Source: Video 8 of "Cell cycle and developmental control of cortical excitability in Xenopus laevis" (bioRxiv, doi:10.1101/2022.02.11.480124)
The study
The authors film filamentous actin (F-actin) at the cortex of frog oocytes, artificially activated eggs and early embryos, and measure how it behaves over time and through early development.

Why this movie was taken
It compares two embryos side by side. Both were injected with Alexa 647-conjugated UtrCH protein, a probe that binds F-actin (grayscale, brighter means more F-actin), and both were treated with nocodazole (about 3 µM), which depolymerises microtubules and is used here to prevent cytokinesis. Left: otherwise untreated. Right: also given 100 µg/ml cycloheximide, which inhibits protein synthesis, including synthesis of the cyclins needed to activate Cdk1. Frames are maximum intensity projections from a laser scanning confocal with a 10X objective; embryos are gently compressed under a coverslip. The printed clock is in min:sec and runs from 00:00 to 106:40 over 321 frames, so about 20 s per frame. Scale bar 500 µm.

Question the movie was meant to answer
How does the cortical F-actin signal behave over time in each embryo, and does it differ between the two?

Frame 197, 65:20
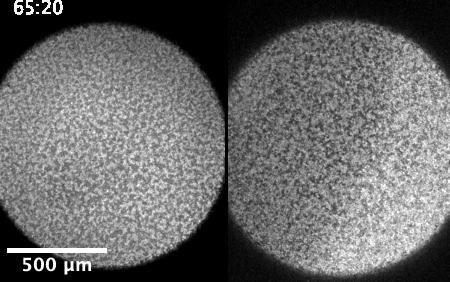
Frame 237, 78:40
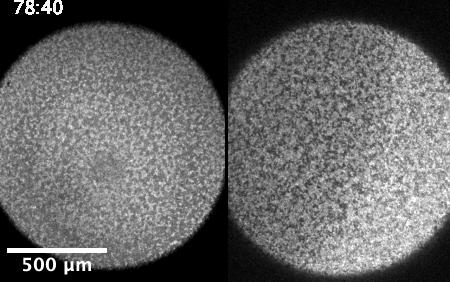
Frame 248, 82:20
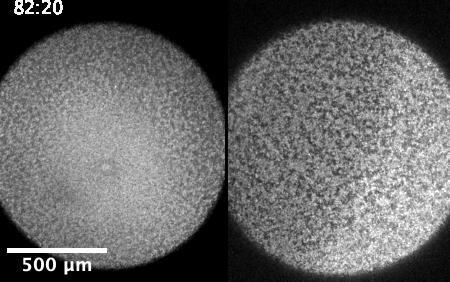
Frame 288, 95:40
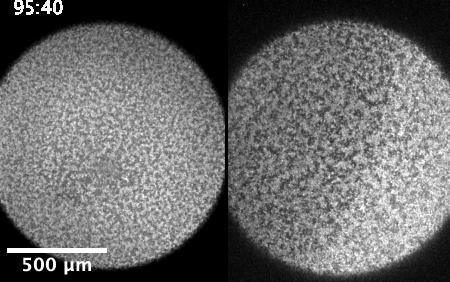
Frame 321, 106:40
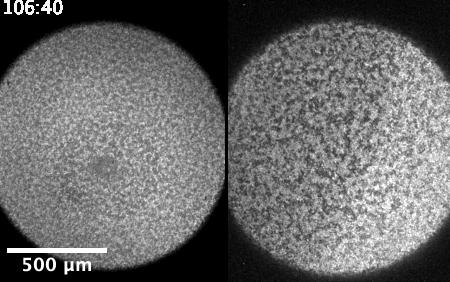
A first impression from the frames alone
One cortical site reverses its actin response: a focal bright spot in the fine (probably mitotic) state, a wave-free dim patch in the coarse state. Seen: the site darkens by about 73:00–76:00 and smooths at 78:40. It gains a bright spot about 40 µm wide inside a dim halo at 82:00–88:20, loses the spot as ridges return, and is a wave-free dim disc at 91:20 and again at 106:40. The spot is strongest when waves elsewhere are almost absent, and the site lies close to where switching begins. Known: chromatin near the cortex can organise an actin cap in oocytes, wounds clear waves around them, and nuclei can act as pacemakers of mitotic waves. Inference: with microtubules depolymerised, chromatin or a nucleus may have drifted beneath the cortex and be driving both the local actin and the leading phase. A healing lesion or the injection site could also explain it.

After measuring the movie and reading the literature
Frog embryo actin spot at mitotic wave origin
In one frog embryo without microtubules, a surface patch close to where the actin changes of all three filmed mitoses began developed a dim disc with weaker waves and, at the third mitosis only, a brief two-lobed bright spot; what lies beneath it was not imaged.

What cannot be settled comes first. No DNA marker, membrane marker or z-sections exist for this movie, and the paper has no other movie of a nocodazole embryo in F-actin. Everything below describes one embryo, and its cause is untested.

Seen: after about 73 min a disc some 100 µm across dims by 11-16%, and wave variation inside it falls to about half that of its surroundings. A compact two-lobed spot, 18 x 43 µm, then brightens to 26% above background near 87 min. Its peak exceeds every control site at every time (z 7.4 against 5.5). The cycloheximide embryo has no persistent equivalent, though it passed through only one mitosis. Duplicate frames and drift do not explain the signal.

The first reader's "reversal" needs correcting. The spot peaks not when waves are lowest (about 82:40) but as they return (86:40-88:00). The core is also weakly bright in late interphase (60-72 and 99-103 min), and this is lost 1-2 min before the authors' mitotic entries. These interphase values are within the control range (z about 2); their support is that the embryo-wide brightest compact feature falls at the site in blocks independent of the spot. The disc is wave-poor, not wave-free.

The strongest result is positional. Waves are lost and return as expanding fronts in all three mitoses, and the fitted origin lies within 55 µm of the site for 6 of 6 fronts, closing from 31-55 µm in round 1 to 5-9 µm in round 3. Masking the site does not move it. The first loss fit is poor.

Inferred: a shallow nucleus is the best single explanation, at about 50%. Nuclei pace mitotic waves in frog extract, and UtrCH marks nuclear and perichromosomal actin in zebrafish. The counts limit this: the exit spot appears in 1 of 3 mitoses, the strong dim disc at 2 of 4 entries and the interphase core in 2 of 3 interphases, so the object must be assumed to approach or grow. The peak is at mitotic exit, whereas zebrafish nuclear actin peaks at prophase. Site and wave origin may simply share the animal pole. A late lesion (20%) remains possible, because wounds clear waves, as do a polar body or contraction dimple.

The preprint passages, legends and figures examined, including Fig 4 for this experiment, mention neither site nor wave origin; the published version could not be opened. Video 5 showed no such spot before its first furrow. What is left as new is the focal disc and spot beside a mitotic-wave origin, in one embryo. DNA labelling with z-sections in several nocodazole embryos would decide it.

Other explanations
1. Lesion or injection scar: 20%. For: wounds in Xenopus embryos freeze and clear nearby waves; onset in the second hour, 1 of 3 mitoses, and persistence of weak waves into interphase all fit late local damage. Against: wounds respond within seconds and close as a contractile ring; here there is slow onset, no closing ring, and brightness changes aligned to the cycle.
2. Animal-pole specialisation, such as the second polar body: 13%. For: near the wave origin, paired dots. Against: invisible for the first hour.
3. Dimple, bleb or yolk/pigment mass moved by contraction waves: 13%. For: timing overlaps surface contraction, and pigment shifts with those waves. Against: wave amplitude, not only brightness, falls at the site; no strong counterpart in rounds 1-2. Focus and depth cannot be checked in a projection.
4. Bleaching, drift, spliced frames or noise: 4%. Against: control sites, no duplicates, stable outline. A fixed dim area at (62,195) behaves as static shading, unlike the site.

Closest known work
Nearest opened: PMC7755385 (passages): mitotic waves start at nuclei in Xenopus extract. Same: a localised origin of mitotic entry and exit waves. Differs: extract, microtubule readout, no cortex or focal F-actin. Left as new: the focal cortical disc and spot near such an origin in a living embryo, in 1 embryo.
- PMC7314552 (opened, passages): nuclei, about 40 µm across, set wave origin in extract. Same differences.
- PMC10214854 (opened, passages): UtrCH builds up in early zebrafish nuclei to a prophase peak and remains near chromosomes; notes that live nuclear actin dynamics in Xenopus embryos had not been elucidated. Differs: fish, known nuclei, no cortical wave suppression, peak earlier in mitosis.
- PMC10918254 (opened, passages): wounds freeze and clear F-actin waves. Same: local wave loss. Differs: within seconds of injury.
- PMC13640693 (opened, passages): Aurora B locally fluidises cytoplasm after mitosis; could bear on the dim halo. Its cited Field 2019 paper was not available.
- Titles/abstract openings only: PMC6080919 (Ran-dependent actin patches on starfish oocyte chromosomes), PMC3690527 (mouse oocyte actin cap), PMC5636809 (starfish Cdk1 gradient).

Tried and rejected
Noise, drift and duplicates. That the spot itself biases the phase maps: masking 80 µm around it leaves the origin in place, and rounds 1-2 precede the spot. That the dim disc is only earlier mitotic entry: wave suppression persists at 91-99 min when neighbours have full waves. That it repeats in Video 5 before cleavage: weak detection, no visible spot or halo. The detector also picks a bright speck at (153,83) early on, so it was never used without position and time course. A first automatic search landed on the scale bar and was discarded.

